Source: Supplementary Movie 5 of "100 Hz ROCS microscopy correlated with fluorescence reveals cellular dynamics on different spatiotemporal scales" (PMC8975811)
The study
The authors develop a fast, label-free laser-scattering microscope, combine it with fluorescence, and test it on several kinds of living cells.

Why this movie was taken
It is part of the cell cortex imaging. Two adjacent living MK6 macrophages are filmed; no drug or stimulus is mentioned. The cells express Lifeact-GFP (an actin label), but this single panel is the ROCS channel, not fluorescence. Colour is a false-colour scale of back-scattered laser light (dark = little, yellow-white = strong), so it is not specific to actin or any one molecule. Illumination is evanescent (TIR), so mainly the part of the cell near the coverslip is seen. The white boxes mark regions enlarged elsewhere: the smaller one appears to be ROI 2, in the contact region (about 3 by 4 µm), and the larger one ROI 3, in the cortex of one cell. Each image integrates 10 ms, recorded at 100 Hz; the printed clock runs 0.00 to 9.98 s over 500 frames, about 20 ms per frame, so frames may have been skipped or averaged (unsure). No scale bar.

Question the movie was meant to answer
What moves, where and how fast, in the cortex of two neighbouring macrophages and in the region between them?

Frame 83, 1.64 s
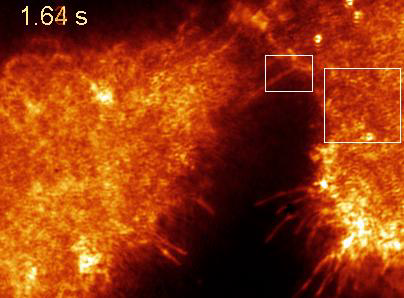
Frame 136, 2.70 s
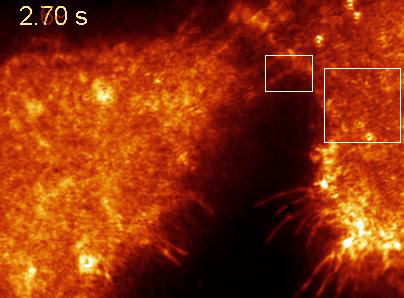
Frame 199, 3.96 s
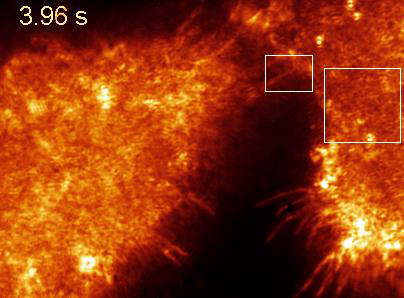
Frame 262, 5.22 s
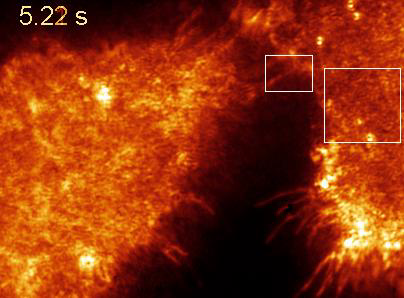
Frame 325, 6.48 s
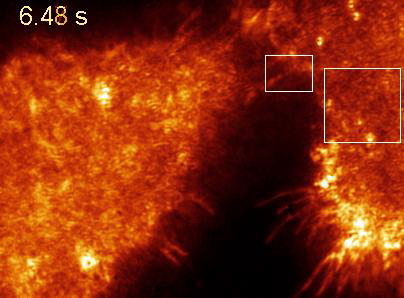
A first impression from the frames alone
The intercellular strand fades only in its inner half, at about the time the right cell's cortex dims. At the start the strand runs as one line from a node on the right cell's edge toward the left cell's fringe. From about 2.7 s it dims. The outer half then recovers, while the inner half falls to about 60% of its starting contrast by 5.2 s and stays low to the end, with no sideways shift. The right cell's cortex loses about a fifth of its signal relative to its static protrusions, mostly by 5 s, and then levels off too. Inference: one event may underlie both. The right cell's underside may have lifted slightly and raised the base of the strand, while the outer part stayed held at the glass or at the left cell. Otherwise the strand is thinning or being uncoupled at its root. A contact that changes from one end within seconds would matter for how resting macrophages keep or release each other.

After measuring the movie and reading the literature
Strand between two macrophages fades near its middle
In one pair of macrophages, the thin strand between the cells lost more than half of its visible contrast along a half-micrometre stretch just inside its middle within about five seconds, and this could not be tied to the dimming of the right-hand cell.

What was not shown comes first. Who owns which part of the strand, and whether it broke, rose or was masked, needs membrane labels and height imaging. These cannot be run here. My rule for a true gap (deep loss with both flanks kept) did not flag the strand, and the second movie of this contact does not repeat a clean gap.

Two resting macrophages lie side by side with a thin strand between them. The first reader saw its inner half fade as the right cell dimmed, and proposed that the right cell lifted and raised the strand's root.

The fade is real in this one strand. Inner contrast falls to 60% of its start by 6-7 s, ridge strength to about 0.4, in red and in green alike. Drift and repeated frames do not explain it. The outer part dips and recovers.

The loss is concentrated in about half a micrometre just inside the middle (0.31-0.42 of start), while the bead just outside is unchanged (0.99). The bright outer piece ends there from 5 s on. How much the root keeps is uncertain: 1.13, 1.01, 0.81 or 0.66 depending on the measure. A small sideways shift, about 90 nm, is present.

The link to the cortex is not supported. The right cell does dim, by 21-23% by 5 s, but earlier than the strand (half-fall 2.7 versus 4.0 s); the slow correlation (0.77) does not beat a randomised null (p 0.12) and the fast one is near zero. Dimming is least near the strand. A delayed link is not excluded: lagged correlations rise to 0.73 at 2 s, in a record too short to judge. Some of the dimming is shared by both cells.

My best guess is two protrusions, one per cell, sliding or parting where they meet (about 40%). The paper does assign the halves to cell 1 and cell 2. A single filopodium bowing off the glass (25%) and masking by the neighbouring lamella (20%; a shoulder grows) remain open.

Such fades are not rare: 2 of 29 other ridges here are as low at that time, 7 of 29 at some time, and 3 of 33 ridges in a J774 movie lose as much in an interior segment. The paper plots this contact only for fast sideways coupling in the passages and figure I read, and no search hit reported it. One event in one cell pair, of an ordinary kind: low interest.

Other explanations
(a) One continuous filopodium bowing or rising out of the evanescent field inside its middle: about 25%. For: TIR illumination, 90 nm shift, more jitter. Against: no height information; no return by 10 s.
(b) Masking by the right cell's lamellar edge spreading beside the strand: about 20% as main cause, probably a contributor. For: a diffuse shoulder grows on the upper side. Against: normalised peak itself falls to 0.68-0.73, and contrast against the dark side alone to 0.3-0.5.
(c) First reader's idea, the right cell's underside lifts and raises the root: about 8%. For: slow correlation r 0.77, and positive lagged values up to 0.73 at 2 s, the edge of the tested range. Against: phase-randomised p 0.12; fast zero-lag correlation about 0; half-fall 2.7 s (cortex) versus 4.0 s (strand), although a lagged link is not excluded; dimming is least near the junction (0.85 and 0.82 versus 0.75-0.77 elsewhere); loss is not deepest at the root.
(d) Illumination, focus or interference drift: about 7% for the strand. Shared flicker exists (r 0.91) but cannot give 0.3 beside 0.99; it may account for part of the cortex dimming.

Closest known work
Nearest: PMC8975811 (the source; keyword passages and Fig. 3 opened): same strand, analysed for fast lateral coupling between the two cells' protrusions. Left as new: only the slow, local loss of contrast, one event.
PMC4964612 (keyword passages opened): TIR-ROCS of J774 macrophages, fast actin and filopodium bending; no parting contact in passages read.
PMC8960877 (keyword passages opened): filopodia twist, buckle and sweep in 3D, which supports rival (a); not macrophage contacts.
PMC5180355, PMC10711657, PMC13105407, PMC6750930 (abstract openings only): bridges between cells, filopodium retraction; no such seconds-scale event seen there.

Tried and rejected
Inner-half averaging (hid the place of loss). First outer window touched the white box; replaced. Automatic gap rule: 0 of 15 other ridges, but it also failed to flag the strand, so that null does not count. Hand-path version: 1 of 12 other filopodia flagged, strand again not flagged (root 0.66), so rarity of the gap is not established. Lagged cross-correlation: 10 s is too short to trust. Movie 6 time-matching: best r 0.71, no clear time. My earlier statement that Movie 6 repeats the fade was too strong. Bootstrap intervals in a check treat 0.1 s bins as independent and are too narrow, so not used. Latrunculin movies not opened.

